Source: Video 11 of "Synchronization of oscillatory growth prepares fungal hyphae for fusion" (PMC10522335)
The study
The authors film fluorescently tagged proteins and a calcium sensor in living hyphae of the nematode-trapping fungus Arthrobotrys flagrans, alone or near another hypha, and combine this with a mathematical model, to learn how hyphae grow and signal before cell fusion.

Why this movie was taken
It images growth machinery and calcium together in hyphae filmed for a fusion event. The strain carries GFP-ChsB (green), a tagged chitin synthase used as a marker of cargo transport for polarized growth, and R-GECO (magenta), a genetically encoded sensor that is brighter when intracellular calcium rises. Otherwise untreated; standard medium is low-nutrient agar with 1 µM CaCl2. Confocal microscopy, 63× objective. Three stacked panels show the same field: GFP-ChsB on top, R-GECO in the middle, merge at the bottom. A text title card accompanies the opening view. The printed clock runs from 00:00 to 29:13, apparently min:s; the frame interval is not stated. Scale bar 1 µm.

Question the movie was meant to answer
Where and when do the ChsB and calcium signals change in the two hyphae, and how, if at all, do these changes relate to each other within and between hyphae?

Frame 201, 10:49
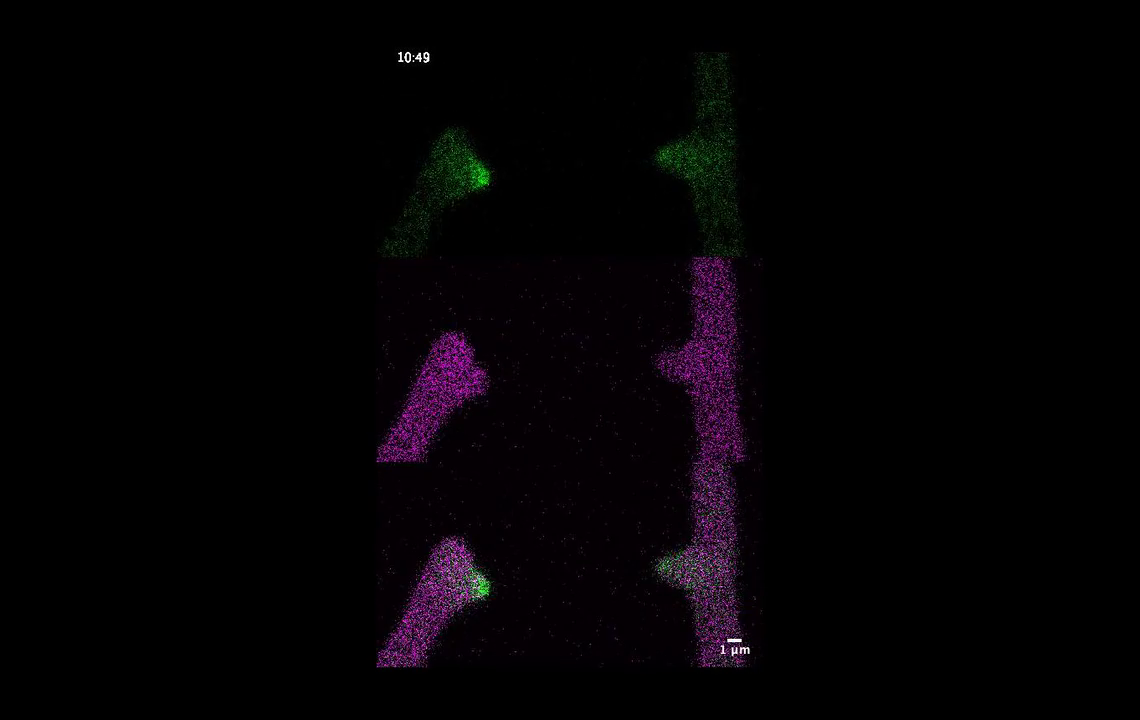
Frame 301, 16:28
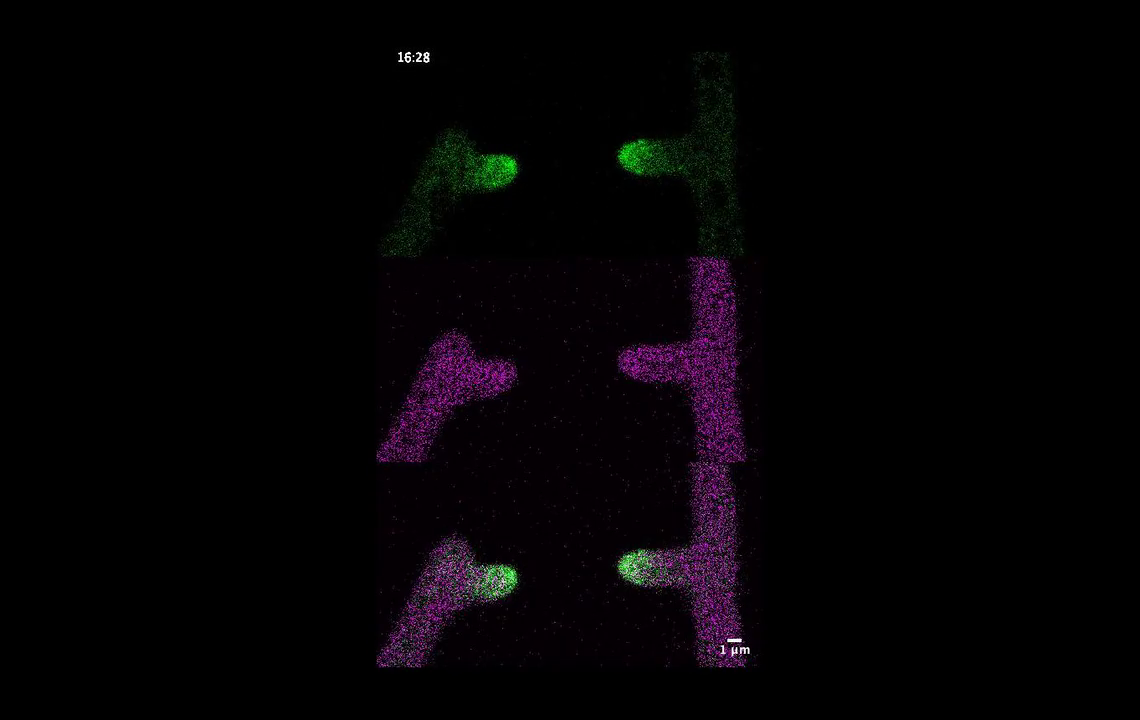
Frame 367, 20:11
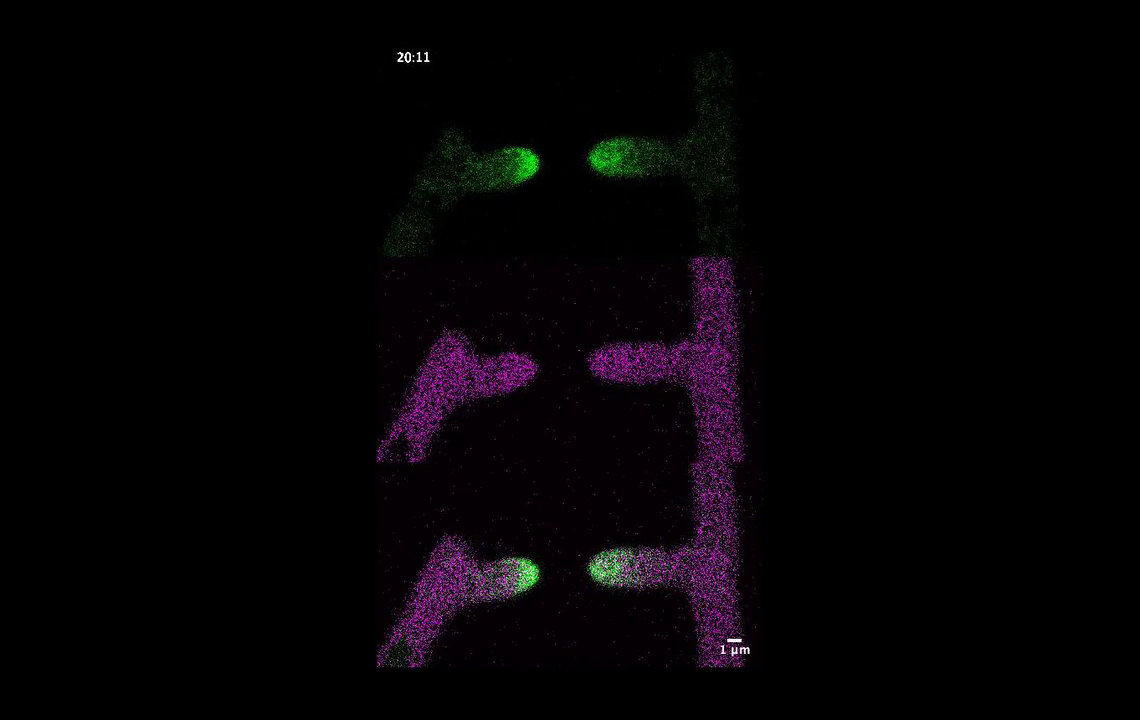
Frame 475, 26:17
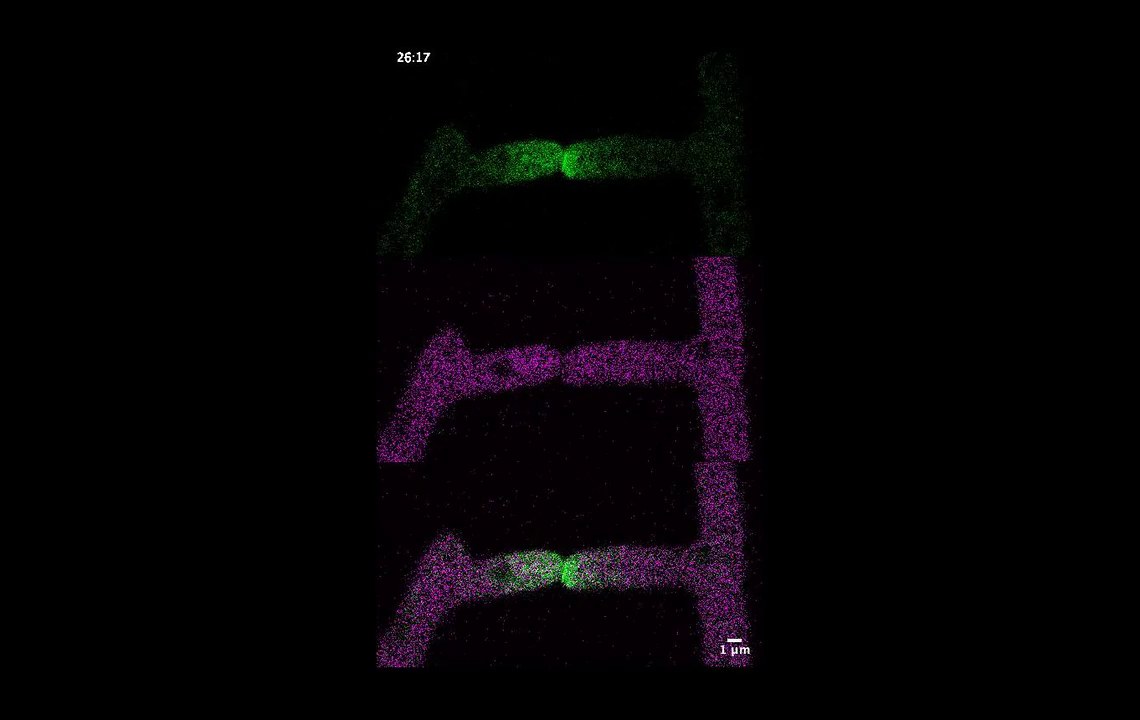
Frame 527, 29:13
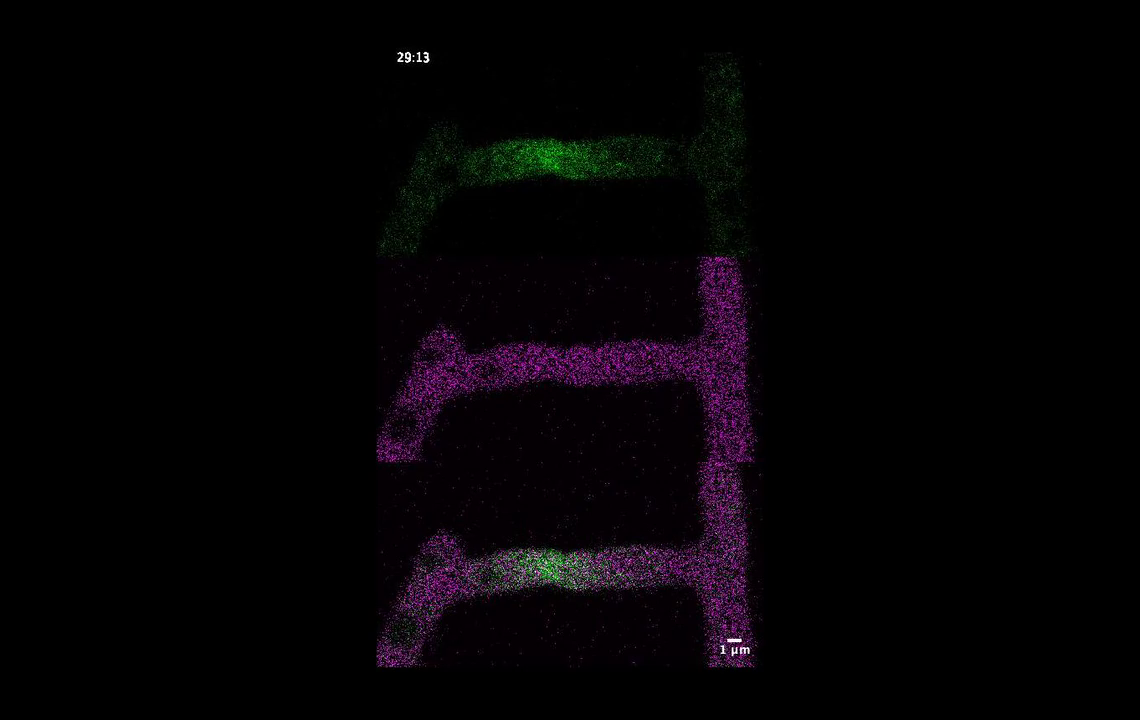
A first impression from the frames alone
The shared cycle speeds up late in the approach and again after contact while the cells stay in antiphase. Frames: peak spacing is about 95-100 s over most of the approach although the gap halves, about 80-95 s in the last minutes, and about 67-70 s after contact, with the partners still taking turns. Inference: both cells change period together, so the rhythms are probably coupled rather than two independent clocks. A lag set only by signal diffusion should shorten steadily with the gap, so contact, tip geometry, a changed cargo pool or cell age may set the pace. In Neurospora, single germlings are reported to oscillate and pairs to adjust their timing when close, which makes coupled pacemakers plausible. Few cycles occur after contact and the ChsB pools overlap there, so the late period is less certain.

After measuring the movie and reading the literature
Paired fungal tips pulse faster near and after contact
In one filmed pair, two fungal tips growing toward each other took turns delivering growth material about every 100 seconds, sped up together late in the approach, and were still taking turns about every 68 seconds after touching.

Before fungal hyphae fuse, their tips take turns recruiting growth and signalling proteins. The first reader noticed that the turns seem to come faster late in this approach and again after contact. I measured GFP-ChsB at both tips through the whole movie. Two limits come first: the size of the effect was seen in one pair and in none of the five other movies opened, and no solitary tip of the same age was available at fine sampling, so its cause is untested.

The observation holds in this pair. For fifteen minutes each tip brightens every 97-100 s. Between about 15 and 23 min intervals fall to about 85-90 s, and after the tips meet they average 65-69 s in all 12 settings for the left tip and 8 of 12 for the right; the other four give 72-90 s. A phase estimate needing no peak picking gives 99, 101, 99, 96, 84 and 70 s in successive windows. Alternation survives: left peaks sit 0.38-0.58 through the right cycle before contact and 0.47-0.56 after it. The 68 s rhythm of the left-right difference beats all 300 surrogates, though the left tip alone does not reach significance. Seam movement is too small to create it, and calcium still rises with ChsB in each cell.

The interpretation is partly supported. The gap halves before the period changes, so a lag proportional to gap is a poor account. But two separate accelerations are not demonstrated: one decline beginning near 15 min fits better than a step at contact, and a ramp plus a further drop cannot be excluded. Coupling is plausible; maturation of both young branches, carried along by locking, is nearly as plausible.

Other movies mostly speak against a general rule. In Video 10 one hypha's calcium period shortens only from 109 to 102 s, without a step. In Video 9 one actin interval shortens to 112 s, but the last peaks of the two cells coincide; Video 5 shows no speed-up.

The paper plots this trace and kymograph in Fig. 4d-e, but reports pooled mean periods and describes slowing and recovery only at the onset of the dialogue. Neurospora work reports oscillation at the contact point and synchrony after merger, with no acceleration in the passages I read. What is left as new is a late acceleration in a single pair. The deciding test is period against gap and time from contact across the authors' many pairs, beside age-matched solitary branches.

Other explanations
1. Time- or growth-dependent speed-up in each cell (new branch tips maturing, rising tip ChsB pool), with phase locking carrying both along: about 33%. For: onset follows tip maturation and rising tip ChsB; would explain why Video 10, with a different geometry, barely changes. Against: nothing measured excludes it. No finely sampled solitary control was analysed.

2. Gap-limited signal delay alone: about 8%. Against: the gap halves (211 to about 110 px) with no period change, and a line in gap fits worse than a hinge. A non-linear, short-range dependence is not excluded.

3. Discrete contact-triggered change (mechanical or wall signalling) as sole cause: about 10%. Against: shortening to 81-95 s precedes contact, and Video 10 shows no step at contact. It may add to the ramp.

4. Artefact (drift, seam wobble, peak picking, bleaching, repeated frames): about 4%. Against: seam test and Hilbert period, surrogates and kymograph, uniform frame doubling. For: dependence of the right-hand late mean on smoothing.

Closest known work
Nearest: PMC10522335 (source, opened): same movie, antiphase and pooled shorter period in pairs than in solitary tips. Left as new: the within-pair shortening late in the approach and the roughly 68 s alternation after contact, in one pair.

PMC13075794 (opened in passages): Neurospora EOP-1 oscillates in single and paired germlings at the same frequency, continues to oscillate at the contact point, pairs adjust timing to reach antiphase, and become in-phase after merger. Same: oscillation after contact, autonomous clocks, timing adjustment. Differs: period stated as consistent (~8 min), no acceleration found in the passages read.

PMC4238974 (opened in passages): HAM-5/MAK-2 alternate about every 4 min per side and co-oscillate in both hyphae for 30 min after membrane merger. Same: oscillation outlasts contact. Differs: in phase after merger, no acceleration found in the passages read.

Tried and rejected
First kymograph used wrong rows and was redone. A step-only model at contact was rejected by BIC. Seam wobble as the cause of post-contact alternation was rejected. A clean R-GECO period after contact was sought and not found. A significant late rhythm in the left tip alone was not found (p 0.117). Repetition of the large speed-up in Videos 5, 9 and 10 was sought and not found. Video 2 edge tracking stayed at its default, so its trace was not used. One script failed for a missing module. Four literature searches returned no report of acceleration in titles and abstracts.

